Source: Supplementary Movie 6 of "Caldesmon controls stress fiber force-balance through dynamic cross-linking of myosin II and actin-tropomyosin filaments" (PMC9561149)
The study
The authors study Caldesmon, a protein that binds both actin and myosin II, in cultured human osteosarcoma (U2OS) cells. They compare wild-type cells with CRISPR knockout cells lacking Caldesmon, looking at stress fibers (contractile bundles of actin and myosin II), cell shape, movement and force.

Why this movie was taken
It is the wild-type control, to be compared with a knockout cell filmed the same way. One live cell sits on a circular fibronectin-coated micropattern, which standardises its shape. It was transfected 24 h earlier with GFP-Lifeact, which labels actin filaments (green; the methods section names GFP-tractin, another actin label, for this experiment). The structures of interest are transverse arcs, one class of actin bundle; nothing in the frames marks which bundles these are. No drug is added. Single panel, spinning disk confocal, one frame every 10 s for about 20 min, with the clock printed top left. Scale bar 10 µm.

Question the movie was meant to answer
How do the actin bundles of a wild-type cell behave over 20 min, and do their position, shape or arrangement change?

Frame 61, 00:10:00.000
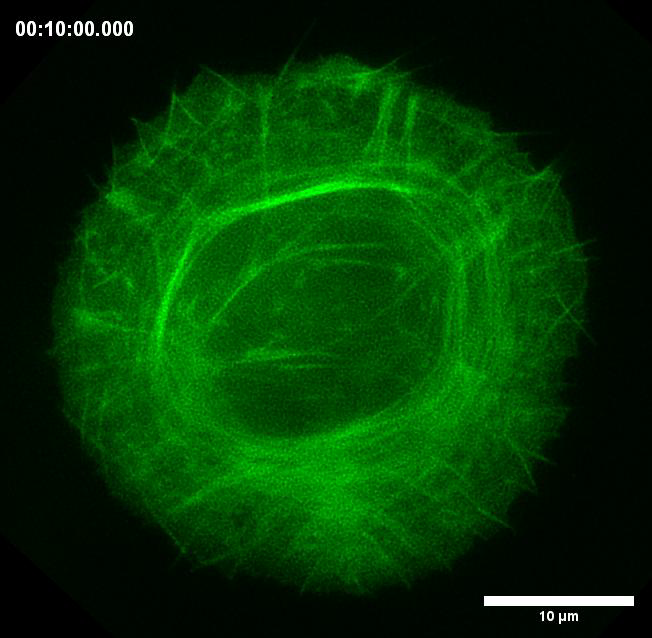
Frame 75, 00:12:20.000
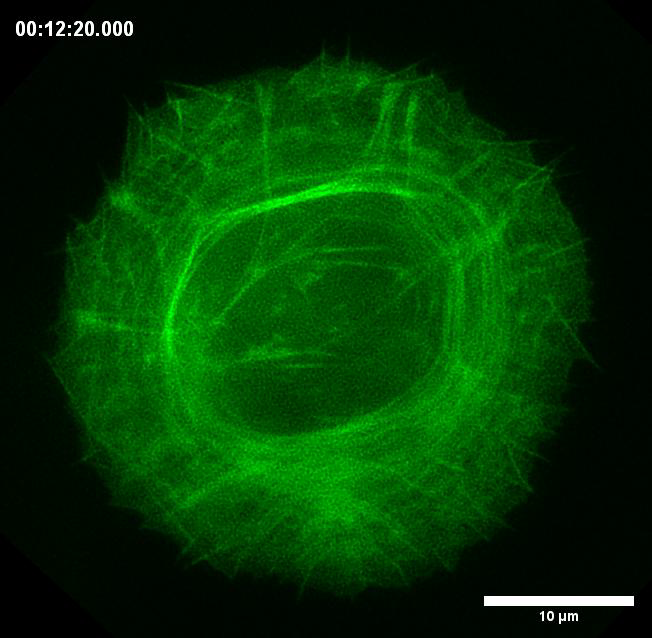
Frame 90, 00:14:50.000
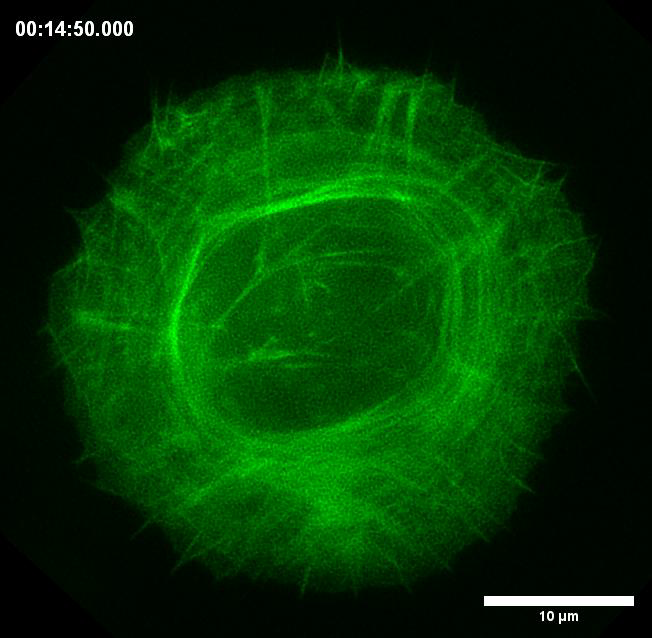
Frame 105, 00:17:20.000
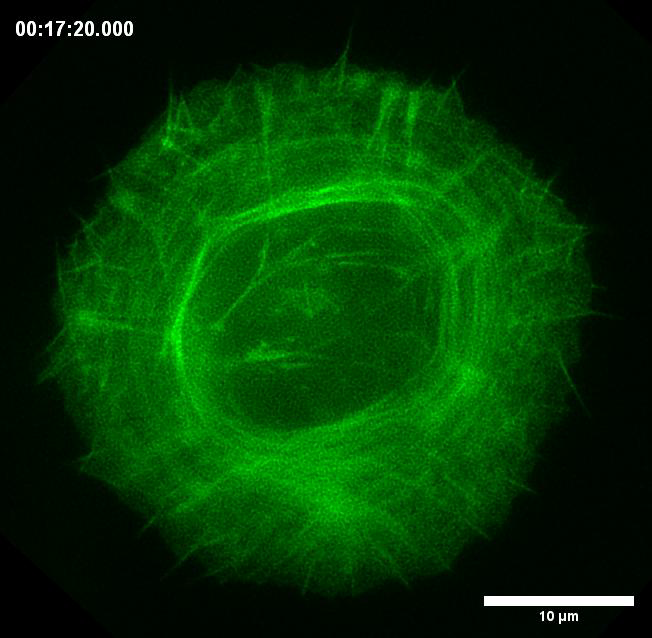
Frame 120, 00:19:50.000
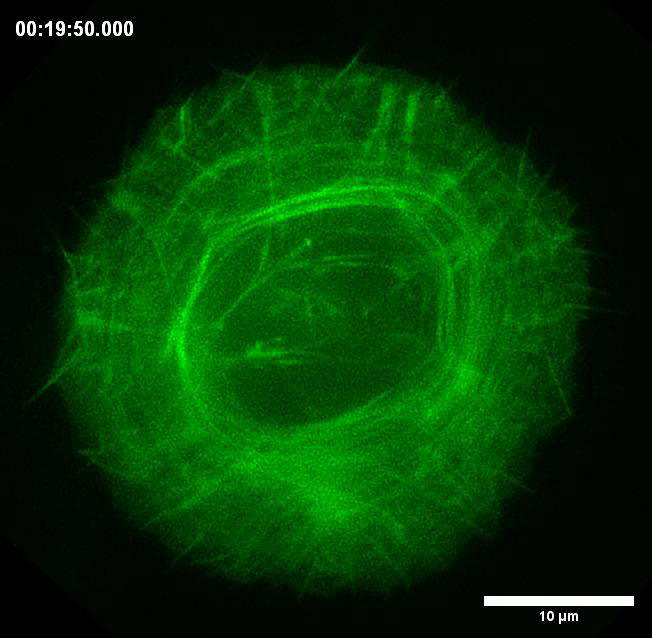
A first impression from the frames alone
A central strand loses its outer half without visible recoil, and an actin spot grows at the stub's tip. The frames show a thin, straight strand that reaches toward the thick arc until about frame 99. By frames 103-105 it ends partway, and from 105 a bright spot sits at the new tip; it looks briefly irregular or forked at 109 and is compact and brighter by 113-120. The tip hardly moves for more than 2 min. From other work, a severed bundle under tension should snap back within seconds. Either the strand carried little tension, the stub was anchored at that point before the rest vanished, or the outer half depolymerised or left the focal plane. Inference: the spot may be a repair-like or anchoring actin assembly at a cortical or membrane site. The notes suggest a break under tension, and the missing recoil argues against the simplest form of that idea.

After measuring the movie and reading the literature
Actin knot grows while a thin strand fades
In one human cell, a small knot of actin grows on a thin actin strand that is still continuous, while the part of the strand beyond the knot, already dimming, fades over two to four minutes instead of snapping.

What cannot be tested comes first: this cell has one actin label and one focal plane, so cause, height and tension are unknown, and the claim concerns one strand in one cell.

The cell centre holds a few thin actin strands inside the ring of arcs. The first reader saw one lose its outer half between frames 99 and 105, with an actin spot growing at the new tip, and asked why a severed bundle did not recoil.

The spot is real. It appears at frames 103-104 with a side spur, roughly triples in contrast by frame 110, and becomes compact. It moves 0.27 µm in 170 s.

The break is not what it seemed. By about frame 86 the strand ends at a corner with a faint transverse bundle, not at the thick arc. The piece beyond the spot is still visible after the spot appears. Its contrast falls from 14.8 (frames 90-94) to 12.2, 11.5, 9.8, 7.2 and 5.0 (115-119), while the inner half does not change. The loss is therefore gradual, and it began before the spot. With no snap there is no missing recoil to explain and no need for special anchorage. Steady neighbouring structures argue against global bleaching or defocus; local tilting out of plane is not excluded.

Among three other movies, one has a similar event. In wild-type Movie 4 a thin strand gains a spur and a node, which splits; the ends go from 1.4 to 3.6 µm apart in 50 s, so real separation is visible at this frame rate. There too one arm dims before the bright node. Against a rule, a node in knockout Movie 5 persists with no break seen. Thus two of three nodes followed to an outcome were succeeded by loss, too few for a rule. Movie 7 is too hazy to count, and nothing can be said about Caldesmon.

The best reading is slow weakening of a thin strand with an actin node forming at the weakening site. The spot gains several times what the outer piece loses, which suggests actin from elsewhere, if intensities are linear. Dimming before brightening keeps a strain-site explanation alive, though the fading is slower than published sites and no lengthening is seen (PMC3749209).

The source paper's passages and figures for these movies treat arc flow and fusion only. The nearest known work is PMC5708734: forked, splitting actin nodes on thin cortical actin. What is left is a modest new case, one-sided fading at such a node. A z-stack with myosin IIA, cortactin and zyxin markers would decide.

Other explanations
1. Outer part tilts out of focus, or the spot is a vesicle, endocytic or adhesion structure lying over the strand: about 20%. For: single plane, spur begins off-axis. Against: adjoining bundle and inner half keep contrast; spot stays on the strand. Not excluded.
2. Strain-site thinning (zyxin type) with local actin refill: about 13%. For: dimming precedes brightening in both events. Against: published sites thin over 2-5 µm in under a minute and lengthen rapidly; here fading takes minutes, and no lengthening is seen. No marker.
3. Break under tension with an anchored stub: about 10%. For: the stub is nearly immobile and the far part does weaken. Against: the strand is continuous at 103-109 and there is no sudden displacement. The bend test only excludes changes larger than about 1 px. In Movie 4 real separation is visible, 1.4 to 3.6 µm in 50 s.
4. Noise, bleaching, display artefact: about 2%.

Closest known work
Nearest: PMC5708734 (opened by passages). Sub-micron Lifeact actin clusters in NRK cells are nodes on thin cortical actin, often fork-like, splitting, merging and moving; formation is Arp2/3-dependent and motion myosin II-dependent. Same: small forked node on thin actin, splitting in Movie 4. Left as new: only that the strand fades on one side of the node over minutes, in one U2OS strand.
PMC3545444 (opened): myosin fragments and compacts actin in vitro, with brightening beside a break and foci. Differs: purified system, brightening after the break.
PMC7877910 (opened): thin, transient cortical stress fibres under the U2OS nucleus, made by NMIIA pulses, and disassembling; no terminal spot in the passages read.
PMC4714978 (opened): low-tension fibres removed by ADF/cofilin.
PMC3749209 (opened): strain sites thin, then refill, or fail with rapid retraction. Shares the order dimming then brightening; differs in speed and the lack of lengthening here.
PMC11118565 (opened): zyxin repair at actin-depleted cores.
PMC5316839 (abstract only): actin stars in HeLa.

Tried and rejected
My first ordering, 'node first, fading second', is withdrawn: the outer part dims from 14.8 to about 12 before the spot. Rapid recoil: none seen. Stub bending: slope -0.77 to -0.90 without trend, too noisy below about 1 px. Fixed-line kymograph: the strand drifts out of it. Halo contamination: excluded. Automatic scan: finds the main spot and both Movie 4 nodes but is unspecific (19 hits in main, 14 in Movie 7, 3 in Movie 4, 4 in Movie 5), so no rate is claimed. A first outer-segment measure starting nearer the spot fell less (10.1 at 110-114, 6.7 at 115-119). In Movie 4 the node's region peak (97-105) only modestly exceeds its earlier range (82-93). The knot at (262,253) on the neighbouring strand was not quantified against that strand's fading, so it is left out of the count.

